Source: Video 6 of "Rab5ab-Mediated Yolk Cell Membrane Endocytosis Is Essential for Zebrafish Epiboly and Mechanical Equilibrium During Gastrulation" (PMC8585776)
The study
The authors ask what membrane removal in the yolk cell does during zebrafish epiboly, when the enveloping layer (EVL) spreads over the yolk cell. They inject morpholinos against rab5ab, a small GTPase of vesicle internalisation, into the yolk syncytium only (512-1024-cell stage).

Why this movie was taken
To compare cortical myosin in control and rab5ab morphant siblings. Embryos are Tg(β-actin:MYL12.1-eGFP), so grey signal is myosin light chain. Left column: control morpholino (cMO); right: rab5ab morpholino (RabMO); the caption says top/bottom, but the labels show left/right. Top row: fluorescence; bottom row: the same views with green particle image velocimetry (PIV) arrows giving local direction and speed of movement. EVL cells are at the top, the yolk cell surface (external yolk syncytial layer, E-YSL, next to the EVL) below. Spinning-disk maximum projections, from 50% epiboly by the caption (40% in a related figure). The printed clock runs 00:00 to 50:15, read as min:s, about 45 s per frame as in the methods (caption says 12 s). Scale bar 25 µm.

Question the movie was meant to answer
How are myosin signal and its movements at the yolk cell surface and EVL distributed over time in the two conditions, and do they differ?

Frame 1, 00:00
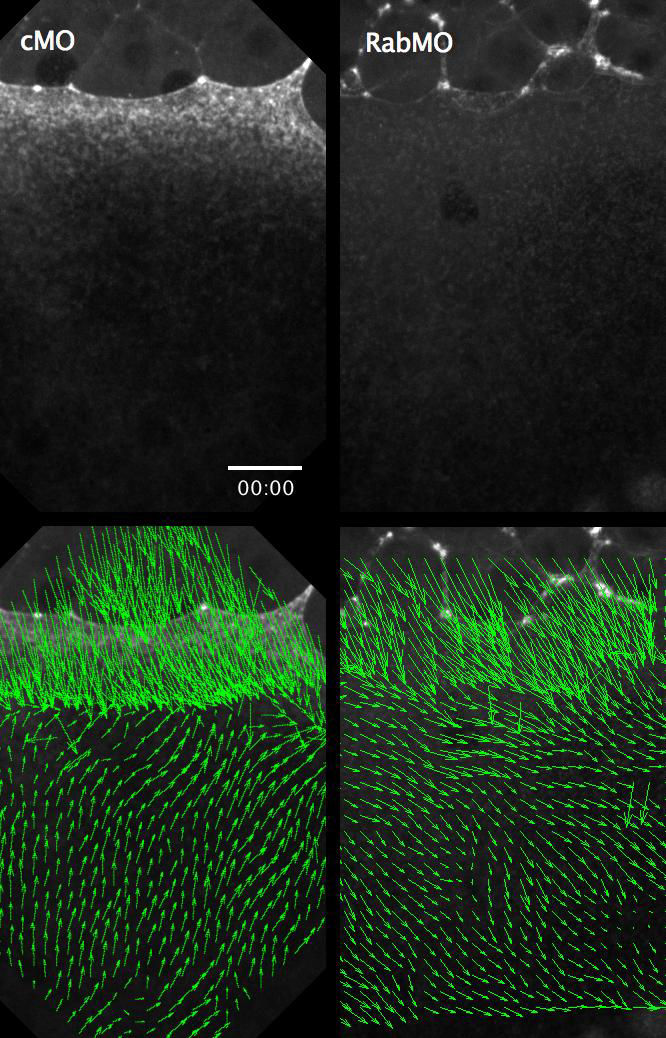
At epiboly the enveloping layer (EVL), a thin epithelium, spreads over the single giant yolk cell, attached at its margin to the yolk's syncytial layer. In other zebrafish work, actomyosin flows from the vegetal side into a band in the E-YSL just ahead of the margin and helps pull the EVL along, while yolk membrane there is internalised (PMC12912265). Rab5ab knockdown in the syncytium tests whether that membrane removal is needed to organise myosin and its flow.

The control already has this machinery: myosin light chain forms a dense, granular belt in the E-YSL against a smooth, scalloped EVL margin, fading vegetally. The EVL and the belt beside it move vegetally while the yolk cortex beyond moves more slowly toward the animal side, so the two streams converge ahead of the margin.

The morphant yolk cell lacks a belt; its myosin is faint and falls off only gently from the margin. Its EVL also advances, but the yolk cortex drifts sideways and obliquely vegetalward, so no opposing stream meets the margin. Morphant EVL cells carry bright myosin clumps at junctions and vertices. Since the morpholino was put in the yolk, this is probably an indirect response, perhaps to altered pull, though a difference in stage or region could contribute.

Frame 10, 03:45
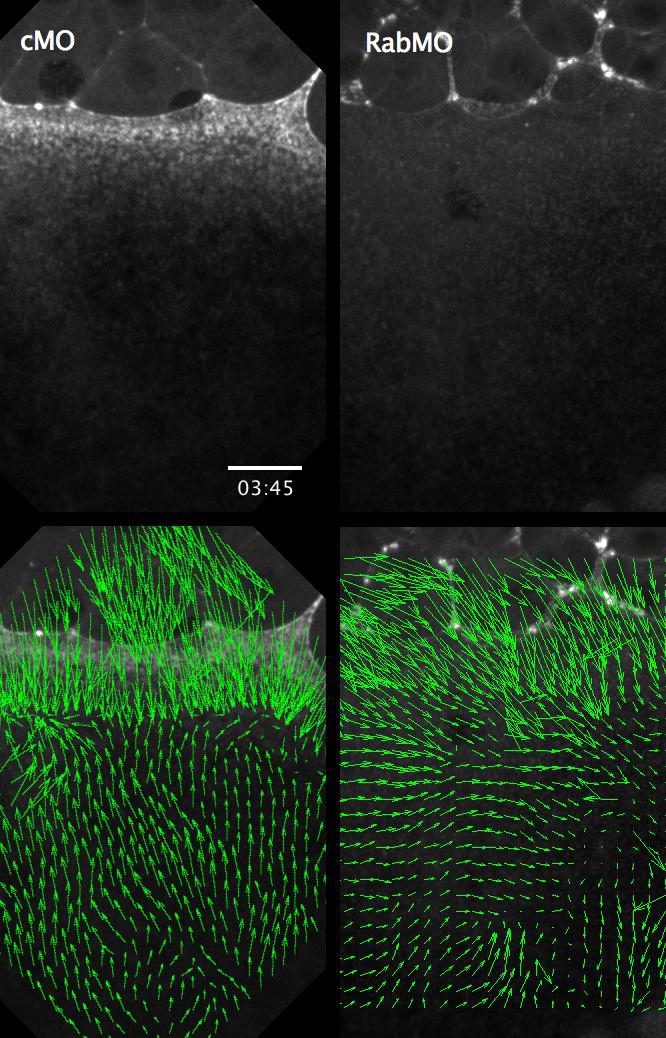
The control embryo keeps advancing: the EVL margin moves vegetally by about 6 µm, near 1.6-1.7 µm per minute, and the E-YSL myosin belt stays dense against it. The belt does not travel as a rigid block. Cortex at the EVL edge keeps pace with the margin, but about 16 µm ahead it moves vegetally at only 0.3-0.4 µm per minute, and beyond about 25 µm it moves animalward at up to 0.5 µm per minute. Cortex is therefore compressed across the belt, so the belt is probably rebuilt from incoming material while membrane removal keeps cortex from piling up; neither process is visible directly.

The morphant EVL also moves vegetally, by about 4 µm, without building a myosin belt. Its yolk cortex mostly creeps obliquely vegetalward and sideways; an animalward turn far from the margin at 03:45 is too brief to count as flow. Because the EVL also slides sideways, part of this is probably whole-embryo drift. A round myosin-poor patch, perhaps over a yolk nucleus, barely moves as the margin nears it, consistent with the EVL advancing without strong cortical inflow. EVL junctions retain their myosin clumps.

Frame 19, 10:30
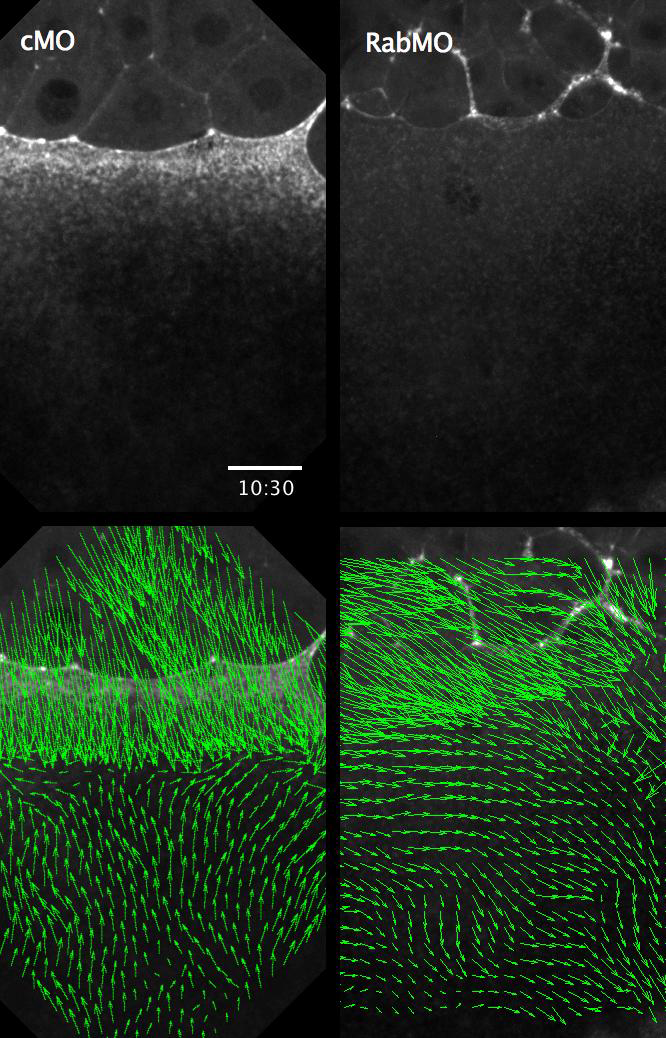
The control yolk cell keeps its contractile zone in step with the tissue it probably helps pull. The EVL margin advances vegetally by about 11 µm, near 1.7 µm per minute, and the myosin belt stays dense along it with the same width. The line where vegetalward and animalward cortex meet travels vegetally too, keeping roughly the same distance from the margin. The belt is therefore maintained as the margin moves, probably by balancing myosin arrival against turnover. The animalward flow beyond it averages about 0.4 µm per minute; it dips near 06:45, when the margin also appears to move faster, so part of that dip may be a shift of the whole embryo.

The morphant margin advances only about 5 µm and slides sideways by about 7 µm. No belt forms, and most yolk-surface movement is sideways or obliquely vegetalward, so an opposing inflow is still missing. EVL junctions remain myosin-rich. The myosin-poor patch drifts sideways by about 3 µm, in step with the yolk cortex far from the margin. Drift shared by the whole embryo can therefore explain less than half of the EVL's sideways slide. Cortex just ahead of the EVL slides almost as fast as the EVL, so the shear probably lies within the yolk cortex rather than at the EVL attachment.

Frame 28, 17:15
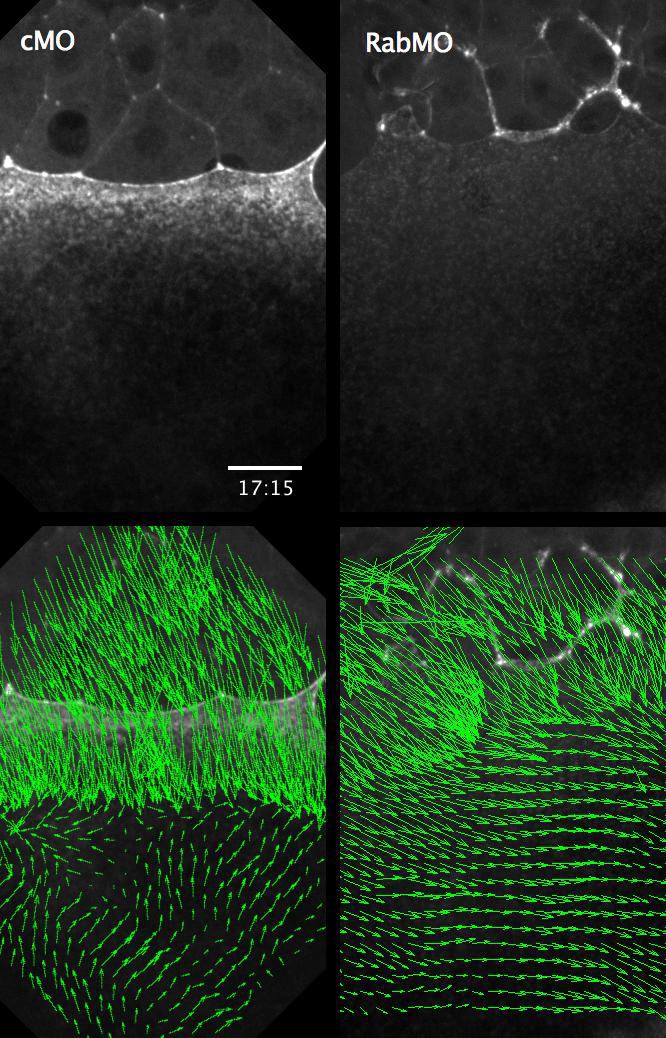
The control embryo carries its EVL forward with the belt remade along it, and its margin gains another 11-12 µm at an unchanged 1.7 µm per minute. The animalward cortical flow averages 0.3-0.4 µm per minute. It nearly disappears at 16:30 and is back by 17:15; because the margin appears to advance slightly faster at 16:30, the lapse may partly be a shift of the whole embryo and is weak evidence that the advance ignores the inflow.

The morphant margin advances about 5-7 µm and slides sideways by roughly 8 µm, still without a belt. Yolk cortex near it streams obliquely vegetalward, with sideways movement beyond and no sustained animalward return. The myosin-poor patch drifts sideways by about 5 µm, again with the cortex around it, so some rotation or drift is shared but does not account for the whole EVL slide.

A cell beside the morphant margin divides. A rounded outline appears at 12:00, a bright myosin ring about 12 µm wide crosses it at 12:45, and the ring closes to a dot by 14:15, after which two rounded outlines meet at that dot. This is what a cytokinetic ring and midbody would look like. The outlines overlap those of EVL cells in projection, so the dividing cell is probably a deep cell. A separate small marginal EVL cell below it, between two myosin-rich margin vertices, fills with grainy myosin by 17:15.

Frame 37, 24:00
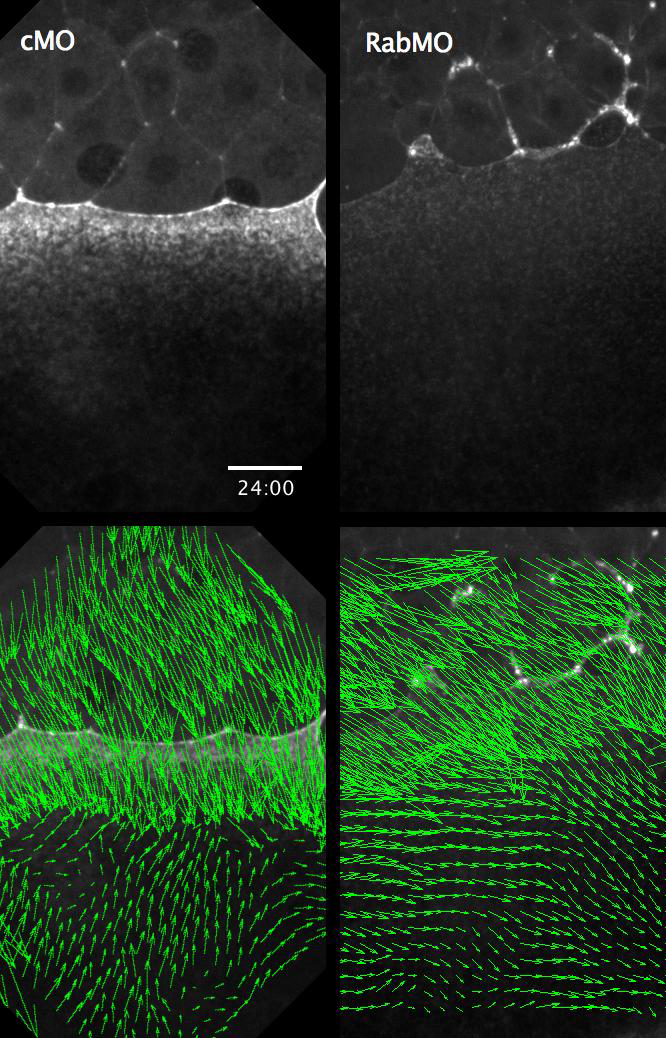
The control yolk cell keeps feeding cortex toward its belt. The animalward inflow averages 0.3-0.45 µm per minute; vectors swirl at 19:30 and form a broad stream by 20:15-21:00. At 20:15, when the inflow looks strongest, the margin looks slowest, so part of this swing may be a shift of the whole embryo. The margin gains about 10-11 µm, near 1.6 µm per minute, and the belt keeps its width. Taking both movements together, margin and cortex close on each other at about 2 µm per minute, much as before, which is a steadier measure than the inflow alone.

The morphant margin advances about 6-9 µm and slides sideways by 4-10 µm, with no belt or opposing inflow. Late in the interval, EVL and much of the yolk cortex surge sideways together, favouring a shared drift or rotation for that surge.

The small myosin-filled EVL cell at the morphant margin narrows its yolk-facing edge from about 14 to 9-10 µm and becomes a bright peak between its neighbours. Its grainy myosin suggests it is constricting actively. Narrowing of the margin by cell rearrangement is expected as epiboly proceeds (PMC13139408), so this part of epiboly appears to operate locally without a yolk belt. Junctional myosin elsewhere becomes more beaded, though focus could contribute.

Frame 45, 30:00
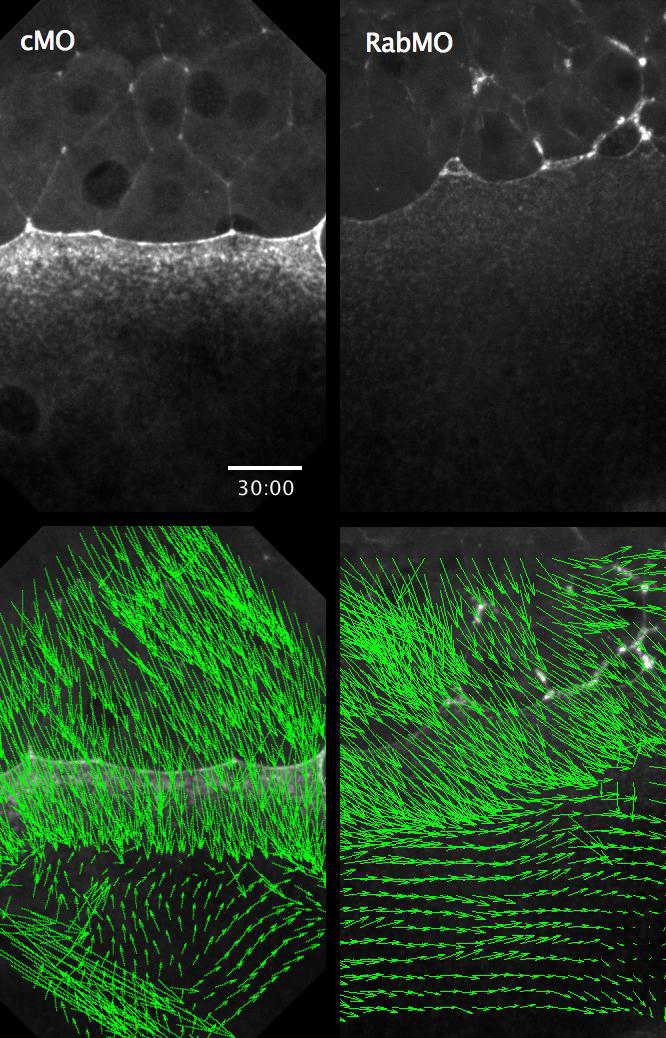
The control yolk cell draws in cortex more weakly now, without the margin losing pace. Inflow about 50 µm ahead of the margin averages near 0.3 µm per minute, compared with 0.5 at the start, while the margin gains about 10 µm, still 1.6-1.7 µm per minute. Vectors beyond the belt shrink at 26:15-27:00, when the margin appears to move faster than average, so part of that lull may be a shift of the whole embryo. Such a shift would also widen the zone that appears to move with the margin, so this is no good evidence that inflow holds the zone's edge back. The long vectors far from the margin accompany a myosin-poor patch entering view, so they may track that, not cortex.

The morphant margin advances 4-8 µm unevenly. A strip of yolk surface about 20 µm wide travels obliquely vegetalward with it, slowing with distance, against cortex sliding only sideways beyond. Coupling to the margin therefore survives; the belt and opposing inflow are what is missing.

The narrow marginal cell shrinks a little further, to about 8 µm along the margin, and the margin edge of another cell shortens from about 21 to 17 µm. Both suggest shortening along the margin, though rotation toward the embryo's edge could foreshorten the second. Junctional myosin condenses from arcs into compact clusters.

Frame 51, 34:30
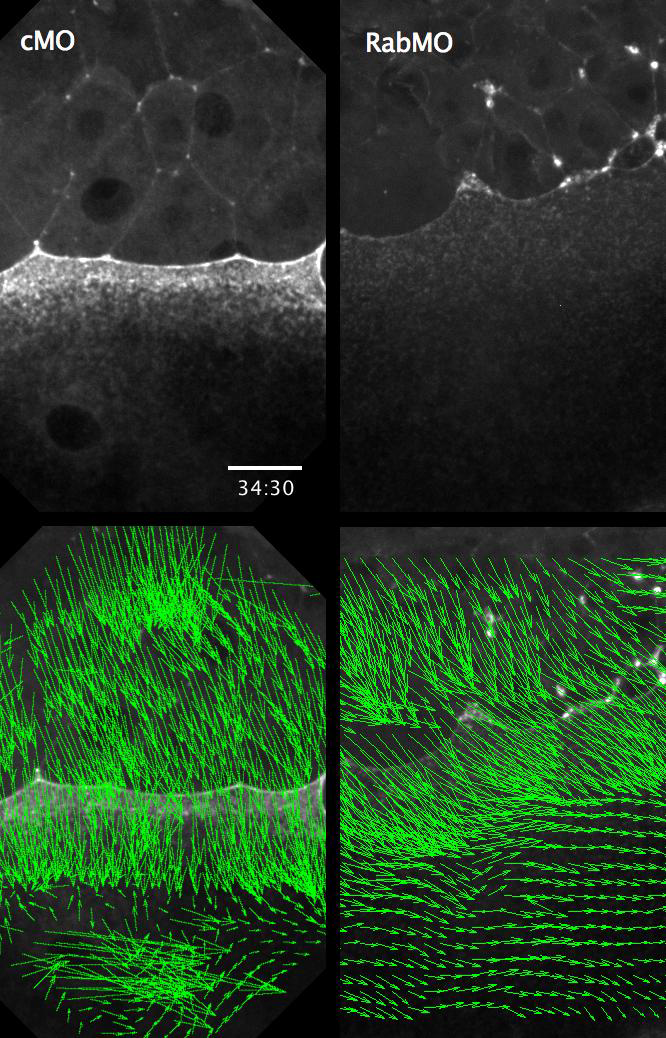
The control yolk cell begins to tighten its EVL margin. One marginal edge shortens from about 47 to 45 µm and its bulge toward the yolk flattens slightly, while the myosin line along it brightens; vertices a cell row behind come together by a similar small amount. Circumferential contraction at the EVL-yolk attachment would do this. The margin gains about 8 µm at 1.8-1.9 µm per minute. The inflow vanishes at 30:45-31:30, partly recovers obliquely, and averages no more than about 0.25 µm per minute; a small shift of the whole embryo could contribute. The myosin-poor patch beyond the belt travels about 19 µm sideways and 5-6 µm vegetally, accompanied by the long vectors and against the local inflow. This strengthens the view that those vectors follow the patch rather than the cortex. It is probably a yolk syncytial nucleus moving beneath the cortex.

The morphant margin speeds up, gaining 5-6 µm (about 1.2 µm per minute) with a similar or slightly larger sideways slide, still without a belt. Its vegetalward yolk movement briefly reaches farther from the margin around 33:00-33:45, then sideways drift returns there. Distant cortex moves vegetally hardly at all, so shared drift cannot drive this advance; EVL spreading or weaker yolk tension might.

The narrow marginal cell becomes a compact, grainy myosin cluster without clear further narrowing, and the shortening edge farther along loses about another 2 µm.

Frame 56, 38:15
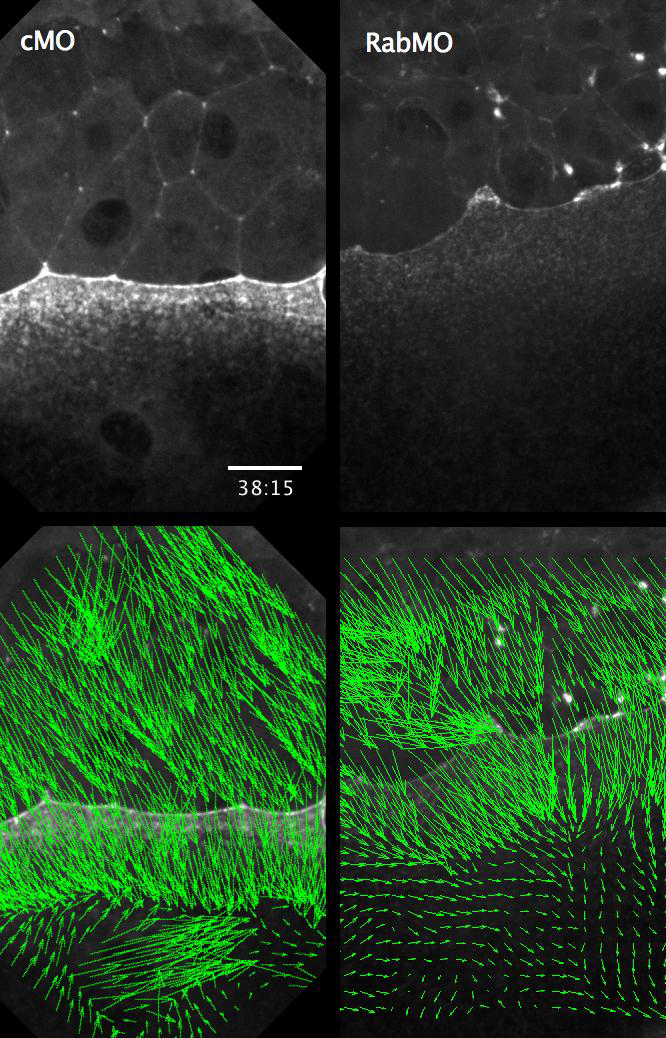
The control margin goes on tightening. The same marginal edge shortens by another micrometre and its myosin line brightens, while vertices a cell row behind keep their spacing, so contraction is concentrated at the EVL-yolk attachment. The margin gains about 7 µm at 1.8-1.9 µm per minute and those rear vertices advance only 5-6 µm, so marginal cells are also lengthening slightly, probably under pull. Animalward vectors, weak and scattered at first, gather along one flank from about 36:45, but average inflow is slight. The myosin-poor patch glides another 18 µm sideways, again with the long vectors. Within the belt a small mottled gap appears, just ahead of a dark rounded body half covered by the EVL margin, perhaps a second yolk nucleus.

The morphant margin advances 4-5 µm, with a similar sideways slide and no belt. Its distant yolk cortex drifts sideways at about 0.5-0.6 µm per minute for most of the interval, and the small, disordered vectors at 38:15 are only momentary. EVL and the adjacent yolk surface move vegetally at about 1 µm per minute while the distant cortex hardly does, so drift alone does not explain the advance.

The grainy marginal cluster resolves into a small myosin-lined arch, slightly narrower than before, though focus limits the comparison.

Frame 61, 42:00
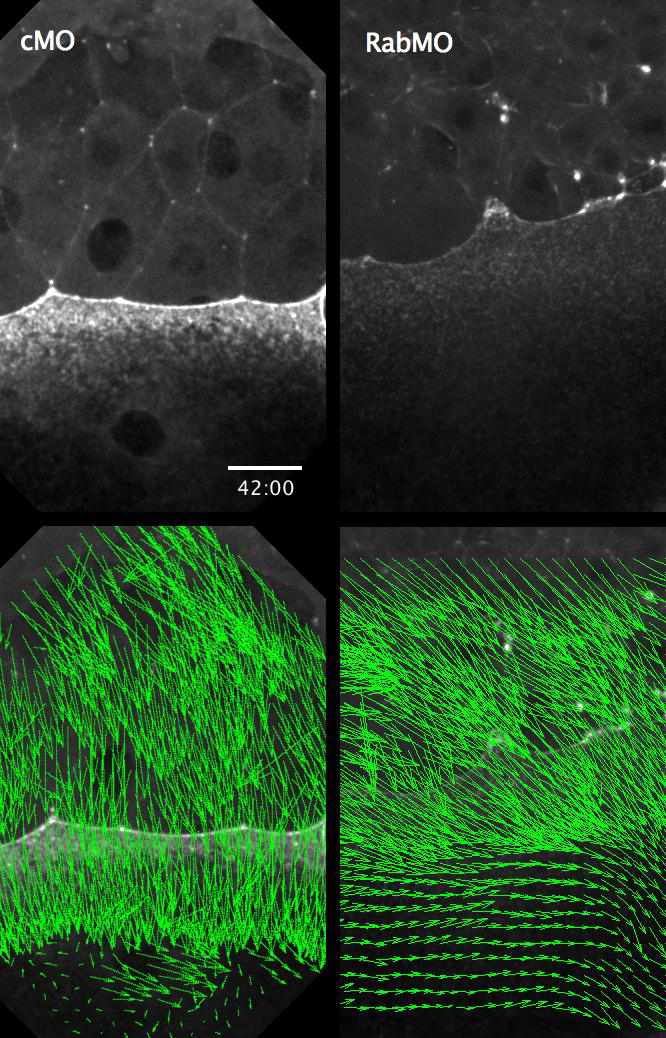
The control yolk cell keeps advancing its margin as the inflow beyond the belt becomes slight. An oblique animalward stream gathers by about 40:30, then thins to small, scattered vectors by 42:00, yet the margin gains about 7 µm, near 1.9 µm per minute. The cortex near the belt turns more vegetalward, so the zone moving with the margin widens slightly; weaker inflow or a slow shift of the whole view could do this. The marginal edge shortens again, to about 43 µm, and its myosin line is brighter, so tightening continues. Marginal cells probably lengthen a little more, since vertices one row behind advance only about 5-6 µm. The myosin-poor patch almost stops, shifting about 4 µm sideways, and the vectors over it shorten, supporting my view that they tracked the patch. The belt therefore closes in on it.

The morphant margin advances 4-5 µm without a belt. Sideways movement of its yolk cortex stops for a moment at 39:00, when the EVL's sideways slide also drops, and returns from about 39:45. That common pause supports a shared drift in the sideways direction. Vegetalward movement is still concentrated in the EVL and adjacent yolk strip, however, which uniform drift would not produce. The myosin-lined arch persists and is slightly narrower.

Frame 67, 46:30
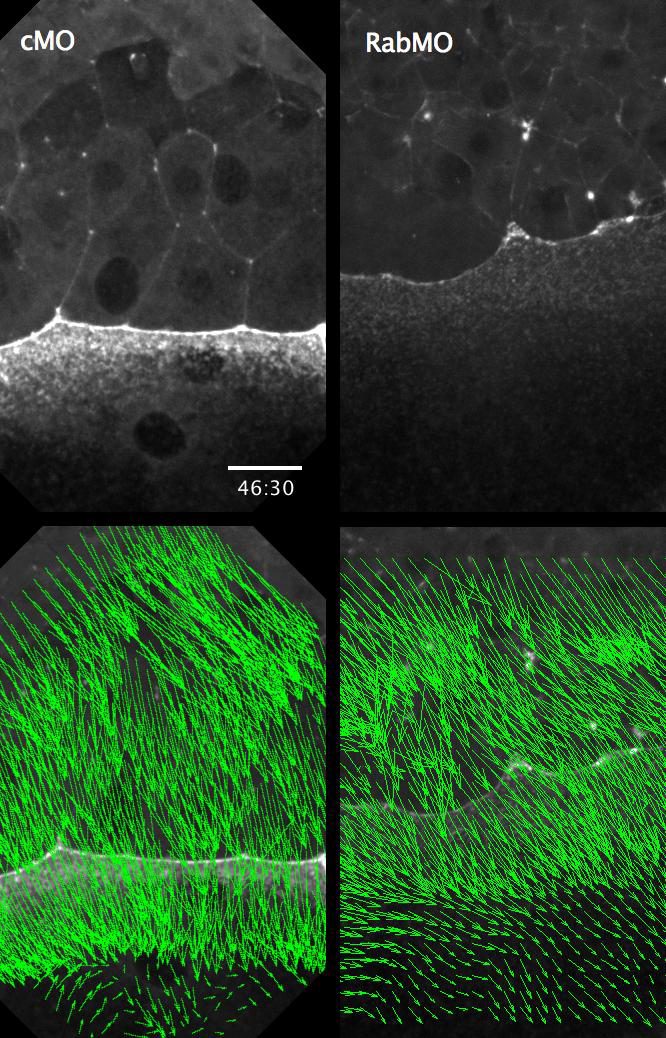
The control yolk cell continues to advance and tighten its margin: it gains 9-10 µm, about 2.0-2.2 µm per minute, while vertices one row behind gain about 8-9 µm, so marginal cells lengthen slightly. The marginal edge shortens to about 41-42 µm and its bulge flattens further. Animalward inflow gathers obliquely around 45:00 but is disordered by 46:30; by now the cortex far ahead, where inflow was strongest early on, has left the view. The large myosin-poor patch drifts about 7 µm sideways with almost no vegetal movement, so the margin closes on it. Long vectors return over it at 42:45-43:30 despite this slow drift, so they are a poor measure of its speed. The mottled gap in the belt grows into a second myosin-poor patch as the dark body under the EVL margin disappears, which fits a yolk nucleus emerging from beneath the EVL. A brighter layer of small cells with an irregular edge follows well behind the margin, probably deep cells beneath the EVL.

The morphant margin speeds up, advancing 6-8 µm, about 1.3-1.9 µm per minute, still without a belt. EVL myosin clumps behind it move 6-7 µm, so the sheet translates with little marginal stretching. Oblique vegetalward movement spreads over more of the yolk surface for moments, including 46:30, but distant cortex averages only about 0.2 µm per minute vegetally, so shared drift remains a minor part of the advance. The marginal arch persists.

